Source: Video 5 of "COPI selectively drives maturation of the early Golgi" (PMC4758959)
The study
The authors use the anchor-away method in budding yeast (S. cerevisiae), in which rapamycin tethers a tagged protein to an anchor, to take COPI out of action rapidly and test its role in secretion and Golgi maturation.

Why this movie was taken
It follows one Golgi structure in one cell after COPI anchoring. The rapamycin-resistant cells carry the COPI subunit Sec21 tagged with FRBx2 and the mitochondrial anchor OM45-FKBPx4, and had 1 µg/mL rapamycin for 10 min before filming. Green is GFP-Vrg4 (early Golgi marker), red is Sec7-DsRed (late Golgi marker), yellow is where they overlap in the projection, and blue is scattered light showing the cell. It is a single merged panel, cropped from a larger movie; fluorescence from all other structures was erased by hand. Confocal Z-stacks taken every 2 s at room temperature were deconvolved, bleach corrected and average projected. The printed clock (min:sec) runs from 02:26 to 10:58. No scale bar is visible in the frames.

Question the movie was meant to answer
How do the levels and positions of the early and late Golgi markers in a single Golgi structure behave over time when COPI has been anchored away?

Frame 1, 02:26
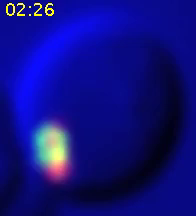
Budding yeast keeps its Golgi as separate cisternae scattered through the cytoplasm, so one cisterna can be followed as it matures. In normal yeast, a young cisterna carries Vrg4, the GDP-mannose transporter that supplies early glycosylation, for about a minute and a half on average [PMC12458367], then loses it and recruits Sec7, the Arf guanine-nucleotide exchange factor of the late Golgi. Early and late markers overlap only briefly. COPI vesicles are thought to drive part of this switch by carrying early residents such as Vrg4 back to younger cisternae. Here rapamycin has tethered the COPI subunit Sec21 to OM45 on the mitochondrial outer membrane, which tests whether the markers can still separate in time without COPI recycling.

About 12 minutes into treatment, this structure near the cell edge already holds both markers in substantial amounts. Vrg4 dominates along one flank, Sec7 dominates at one end, and between them the signals coincide strongly. The structure is therefore a hybrid of early and late Golgi, with the markers mixed but not uniformly. Partial segregation is not itself abnormal, since early and late markers also occupy separate zones in normally maturing cisternae [PMC5047698]. It could be one membrane with distinct domains or several cisternae clustered together, since a projection can superimpose neighbours near the resolution limit. A single moment also cannot distinguish a stalled hybrid from an ordinary brief transition; the following minutes should.

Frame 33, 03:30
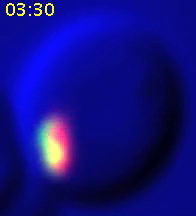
The structure keeps both markers over this minute, but their arrangement inside it changes within seconds. A compact Vrg4-rich patch stands apart from the Sec7-containing membrane near 02:48. Ten seconds later the markers overlap along almost the whole length, and they then partly separate again. By 03:30 Vrg4 lies mainly along the flank toward the cell edge and Sec7 along the inner flank, with a strongly shared region between them. So the domains seen at 02:26 were not fixed zones.

Either markers are redistributing within continuous membrane, or clustered early and late cisternae are shifting past one another; a projection cannot separate these. Probably Sec7, a peripheral protein that cycles on and off membranes, can change location faster than the transmembrane protein Vrg4.

Sec7 is more prominent than at 02:26, yet Vrg4 has not been cleared. Continued Sec7 recruitment without Vrg4 removal would fit impaired COPI recycling, but one minute is still within the span of normal maturation.

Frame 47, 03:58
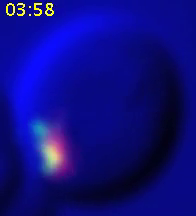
The structure stays hybrid, but it shows more side-to-side order than the earlier reshuffling suggested. Through this half minute Vrg4 keeps largely to the flank facing the cell edge and Sec7 to the inner flank, with overlap between them. Within that arrangement the membrane stays mobile: the strongest Sec7 region shifts toward the opposite end by 03:48, and by 03:58 a small Vrg4-rich, Sec7-poor patch juts out toward the cell edge. A similar patch appeared at 03:34 and was gone by 03:40, so this one may not be a lasting separation.

Such patches coming and going would fit a cluster of early and late elements held together and jostling, though a tubulating continuous membrane could look similar.

The structure is also shrinking: total Vrg4 and total Sec7 both fall by about 40% between 03:34 and 03:58. The fall builds over some twenty seconds and comes with a smaller marked area, so it is not just a blurred Z-stack. A joint loss is not maturation, which would exchange one marker for the other. Membrane carrying both markers may be leaving or fragmenting into pieces too small or dim to follow. Vrg4 has not been selectively cleared.

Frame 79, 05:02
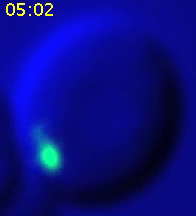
The structure loses all its Sec7 but only part of its Vrg4, the reverse of normal maturation, in which Vrg4 leaves as Sec7 arrives. By 04:08 Sec7 is only a faint patch on the inner side, partly apart from the Vrg4 membrane. From 04:16 it is undetectable, and it stays so through 05:02. Vrg4 has fallen to about half its level before 03:30, but this fall stops by about 04:04 and the remainder then holds steady.

Sec7 may have dissociated into the cytosol, or late membrane may have broken into fragments, some taking Vrg4 along. In the uncropped recording of the same cell no bright Sec7 body departs. Only dim Sec7 wisps appear beside the structure and toward a neighbouring Golgi structure, and Sec7 rises elsewhere in the cell as it falls here. Dispersal and exchange with other Golgi elements therefore fit better than departure of one large late cisterna.

Either way, a late component can be stripped off with COPI anchored while a core of the transmembrane protein Vrg4 remains, which would fit a blocked COPI export route. The Vrg4 membrane remains pliable, stretching into a curved, dimmer band at 04:40 and then becoming compact again with a thin extension toward the cell edge. Whether it can recruit Sec7 again is now the question.

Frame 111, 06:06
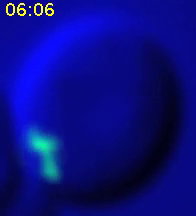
The structure remains a Vrg4-only, early-type Golgi element throughout this minute. Sec7 stays undetectable, so its absence has now lasted about 1 min 50 s and is not a brief flicker. Vrg4 shows no loss; if anything it creeps up, by about a fifth since 04:22. With COPI anchored, the membrane has shed its late marker without advancing in identity, and may be slowly accepting new early membrane. Probably the conditions that recruit Sec7, such as active Arf1 and Rab GTPases, have not yet been re-established here.

The membrane keeps changing shape. It stretches into a rod by 05:12, compacts by 05:24, extends a thin arm from a rounder head by 05:34, gathers again by 05:44, and by 06:06 is a broad head with a dimmer stalk. Vrg4 looks dimmer when spread out and brighter when compact, so these second-to-second swings are mostly redistribution, on top of the slow gain. Repeated regathering favours a connected tubular membrane, or closely tethered elements, over independent cisternae drifting past one another, though the projection cannot settle this.

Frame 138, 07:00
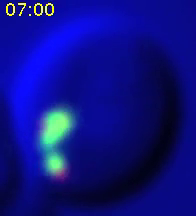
The structure begins to regain Sec7 while still full of Vrg4, so it is becoming a hybrid again instead of exchanging one marker for the other. A faint Sec7 fringe on the inner flank at 06:14 is gone by 06:16, and a weak patch flickers inside the body at 06:28. From 06:34 Sec7 persists, overlapping Vrg4 in the main body, then showing as a weak patch between two Vrg4 lobes at 06:42 and at the far tip by 06:50. At 07:00 both lobes hold some Sec7, with a Sec7-rich fringe still at that tip.

Sec7 may be binding from the cytosol at several sites, or small late elements may be rejoining the cluster. The uncropped recording shows no bright Sec7 body arriving, and Sec7 declines elsewhere in the same cell as it returns here, which would fit exchange through the cytosol or through small carriers. Either way, its earlier loss was reversible, and its return did not require prior Vrg4 removal.

Vrg4 also increases, to well over its level at 06:06, while the structure lengthens into two lobes joined by a dim neck. Redistribution within a fixed membrane cannot explain this gain. Early membrane has probably been added in small pieces, since no large Vrg4 body is seen joining.

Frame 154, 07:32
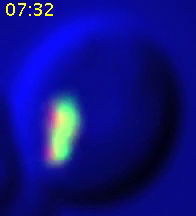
The structure is now clearly hybrid again: it has gained substantial Sec7 over this half minute without giving up Vrg4. The weak Sec7 of 07:00 spreads into both lobes by 07:06 and becomes strong at the far end of the structure by 07:26, where it overlaps heavily with Vrg4. Vrg4 dims around 07:06 but is bright throughout the rod by 07:32, so that dip was not clearance.

Sec7 often occupies more than one patch at once, and these patches change sides within seconds. At 07:32 two Sec7-rich patches lie along the flank facing the cell edge, with Vrg4 dominating the inner flank, the reverse of the arrangement at 03:58. The structure therefore keeps no fixed early and late sides, although it could have rotated as a whole.

Separate Sec7 patches could be domains in connected membrane or several late elements clustered with early ones. Either way, Sec7 has come, gone and returned while Vrg4 stayed, which fits continued late-marker turnover with early-marker recycling blocked.

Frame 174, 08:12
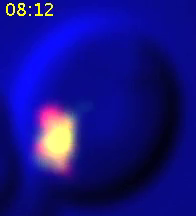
The hybrid structure continues to take up Sec7, steeply until about 07:50 and then levelling off, while still retaining Vrg4. It now holds more Sec7 than it did before its earlier loss. At 07:38 Sec7 is concentrated at one end and along parts of both flanks. By 07:46 it overlaps Vrg4 intensely through the main body, and by 08:12 both markers fill a compact bright core. Saturation there prevents judging their ratio, but Vrg4 has clearly not been cleared and its total is still rising slightly.

In the uncropped recording, the nearest Sec7-rich Golgi structure fades from strong to undetectable between about 07:28 and 07:52, just as Sec7 climbs here, with only dim Sec7 patches between the two. Sec7 has probably been transferred, either through the cytosol or on small late elements. Positive feedback could help one structure win, since known work shows that the Arf1 it activates helps recruit more Sec7.

Overlap is not complete mixing. A dim Sec7-rich, Vrg4-poor region lies toward the cell edge from about 07:42 and becomes a distinct lobe there by 08:12, while Vrg4-dominated membrane shrinks to faint fringes. The structure also branches around 07:58 before compacting, so connected domains and clustered cisternae both remain possible. The lobe may be late membrane beginning to segregate, a possible route for another Sec7 loss.

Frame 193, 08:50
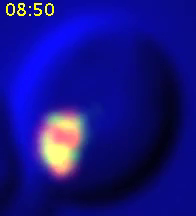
The structure holds its hybrid state at a high level, with abundant Sec7 and Vrg4 together for the whole interval and no sign that either is being cleared. The Sec7-rich lobe I suggested was beginning to segregate does not leave. By 08:24 a second body rich in both markers lies beside it. By 08:30 Sec7-rich membrane fills the gap between this body and the main core, and by 08:50 it forms a band between two regions where the markers overlap.

The markers still have not mixed fully. A Vrg4-rich, Sec7-poor tip appears at the interior-facing end at 08:16, stands off as a faint patch at 08:22, and is back at 08:34 and 08:44–08:46. Smaller Vrg4-rich patches come and go on the cell-edge side at 08:18 and along several margins by 08:50. The tip may be a Vrg4 domain of this membrane or a small early element touching it.

Two hybrid bodies that separate and regather, as in the elongated core at 08:44, would fit several cisternae clustered together, each carrying both markers. A folded, connected membrane with shifting domains remains possible. Rotation could also change which parts overlap in projection. Late membrane is probably being rearranged within the cluster rather than exported.

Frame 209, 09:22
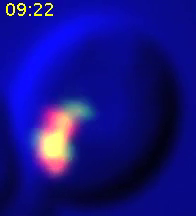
The structure still carries abundant Vrg4 and Sec7, but their domains now come apart and recombine within seconds, so prolonged hybrid identity does not mean stable mixing. At 08:56 a Sec7-rich lobe lies beside a small Vrg4-rich tip, both next to the shared core. By 09:06 two Sec7-rich arms and two Vrg4-rich patches project from that core, and by 09:16 the markers overlap again in two bodies.

By 09:22 a single bright overlapping core has Sec7-rich membrane at both ends, and a dim, Sec7-poor arm of Vrg4 membrane reaches toward the cell interior. This could be a tubule drawn out of connected membrane or an early element swinging away from a cluster. Similar Vrg4 tips have regathered before, so it is not yet evidence of Vrg4 export.

The markers can thus still segregate locally with COPI anchored, probably through membrane sorting or movement of clustered cisternae. What remains missing is lasting removal of Vrg4 from the structure.

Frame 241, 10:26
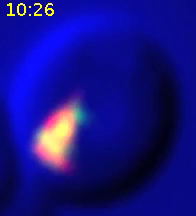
The structure remains a hybrid, and the Vrg4 arm seen at 09:22 proves not to be an exit from it. By 09:32 only a faint Vrg4 tip is left there, and by 09:44 the markers overlap through most of the body. Vrg4-rich membrane then reappears at that same interior-facing end at 09:54, and by 10:16 it forms a bright patch beside a Sec7-rich, Vrg4-poor region. By 10:26 that patch has shrunk to a small remnant, while Sec7-rich edges flank a broad shared core.

Recurrence at one end suggests a tethered early cisterna or a semi-stable Vrg4 domain, rather than random mixing. Its swings in brightness could be Vrg4 flowing in and out of the core, or an early element moving over and away from it in projection.

Strong Vrg4 and Sec7 have now coexisted for about three minutes, far beyond the brief overlap of normal maturation. With COPI anchored, local sorting or rearrangement evidently continues, but Vrg4 is not lastingly removed, probably because its recycling route is missing.

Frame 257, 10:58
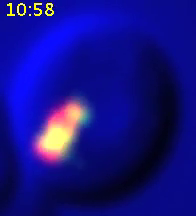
The structure ends the movie as a hybrid, still rearranging its domains but not losing Vrg4. At 10:32 two regions rich in both markers sit at opposite ends, joined by Sec7-dominated membrane. By 10:36 the overlap is spread over several smaller spots, and by 10:52 Sec7 dominates the interior-facing half while the strongest overlap stays in a core near the cell edge. By 10:58 a small shared body is back at the interior end. Vrg4-rich membrane stays at that tip almost throughout, though it fades to a faint fringe at 10:52, which favours a semi-stable domain or tethered cisterna.

Over eight and a half minutes, this structure lost all its Sec7 and regained more than it had, while Vrg4 fell to about half, then climbed above its starting level, and was never cleared. Normal cisternae hold Vrg4 for only about a minute and a half on average [PMC12458367]. With COPI anchored, late-marker dynamics thus continue without lasting early-marker removal, as expected if COPI recycles Vrg4. One structure cannot prove that, and whether it is one membrane or a cluster remains unresolved.

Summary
Yeast Golgi cisternae normally mature by losing early residents such as Vrg4, which stays about 94 s on average [PMC12458367], and recruiting late proteins such as the Arf exchange factor Sec7, with brief overlap. COPI is thought to return early residents to younger cisternae. Here Sec21 was tethered to mitochondria before filming.

At 02:26 the structure was already a hybrid, with Vrg4 and Sec7 in overlapping but unequal domains that rearranged within seconds. From about 03:34 both markers fell together. Sec7 was undetectable from 04:16 to 06:06, while Vrg4 levelled off at about half and remained in a flexible, compact or tubular body (05:02). Sec7 flickered at 06:14 and 06:28, persisted from 06:34, and climbed to a plateau by about 07:50. Vrg4 rose in parallel to above its starting level. Both stayed abundant to 10:58, locally separating and recombining without lasting Vrg4 loss. Probably Sec7 exchanged with other Golgi elements through the cytosol or small carriers, while Vrg4 lacked its recycling route. One connected membrane or a cluster of cisternae could produce this behaviour.

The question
After COPI anchoring, Vrg4 stayed in the structure throughout, though its amount halved and then recovered, whereas Sec7 was present, disappeared and returned in greater abundance. Their positions were dynamic: they overlapped strongly yet repeatedly formed separate domains. Frames 02:26, 05:02 and 07:32 show the loss and return of Sec7; 08:50 and 10:58 show prolonged coexistence with partial segregation.

The movie answers clearly for the visible behaviour of this one structure, but only partly for mechanism. Saturation, projection and manual erasure limit measurement. In a movie from the same study without COPI anchoring, tracked single cisternae switch from Vrg4 to the late enzyme Kex2 within about 80 s, so persistent Vrg4 with Sec7 here is abnormal. It supports but cannot prove that COPI is needed to remove Vrg4. It also cannot show that Sec7 turnover is COPI-independent: when COPI was degraded instead of anchored, hybrid cisternae kept both early and late markers without this loss and gain [PMC5047698]. The full recording of this cell continues past 10:58, and the structure later shrinks, losing Sec7 and most of its Vrg4 by about 14:20, so Vrg4 retention is prolonged but not permanent.

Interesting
First, Sec7 returned to membrane that had never been cleared of Vrg4. The late Golgi program may be able to restart without clearing early residents. The return is certain; direct recruitment, rather than arrival of late elements, is uncertain. Photobleaching Sec7 and tracking Arf1 activity and a transmembrane late marker would help separate these.

Second, a Vrg4-rich tip recurred at the interior-facing end from about 08:16 to 10:58. It could be a semi-stable domain retaining some sorting, or a small early cisterna touching the structure. I am moderately confident in its recurrence, but not its identity. Super-resolution imaging and correlative electron tomography could show whether the membrane is continuous.

Third, Sec7 in this structure moved opposite to Sec7 elsewhere in the cell. In the uncropped recording, Sec7 rose in other Golgi structures as it vanished here around 04:00, and a neighbour lost nearly all of its Sec7 between about 07:28 and 07:52 as this one gained it. No bright body crossed between them. Golgi structures may compete for a shared Sec7 pool, or pass small late carriers; this rests on one cell with saturated signal. Photoconverting Sec7 on one structure and watching where it reappears would test this.

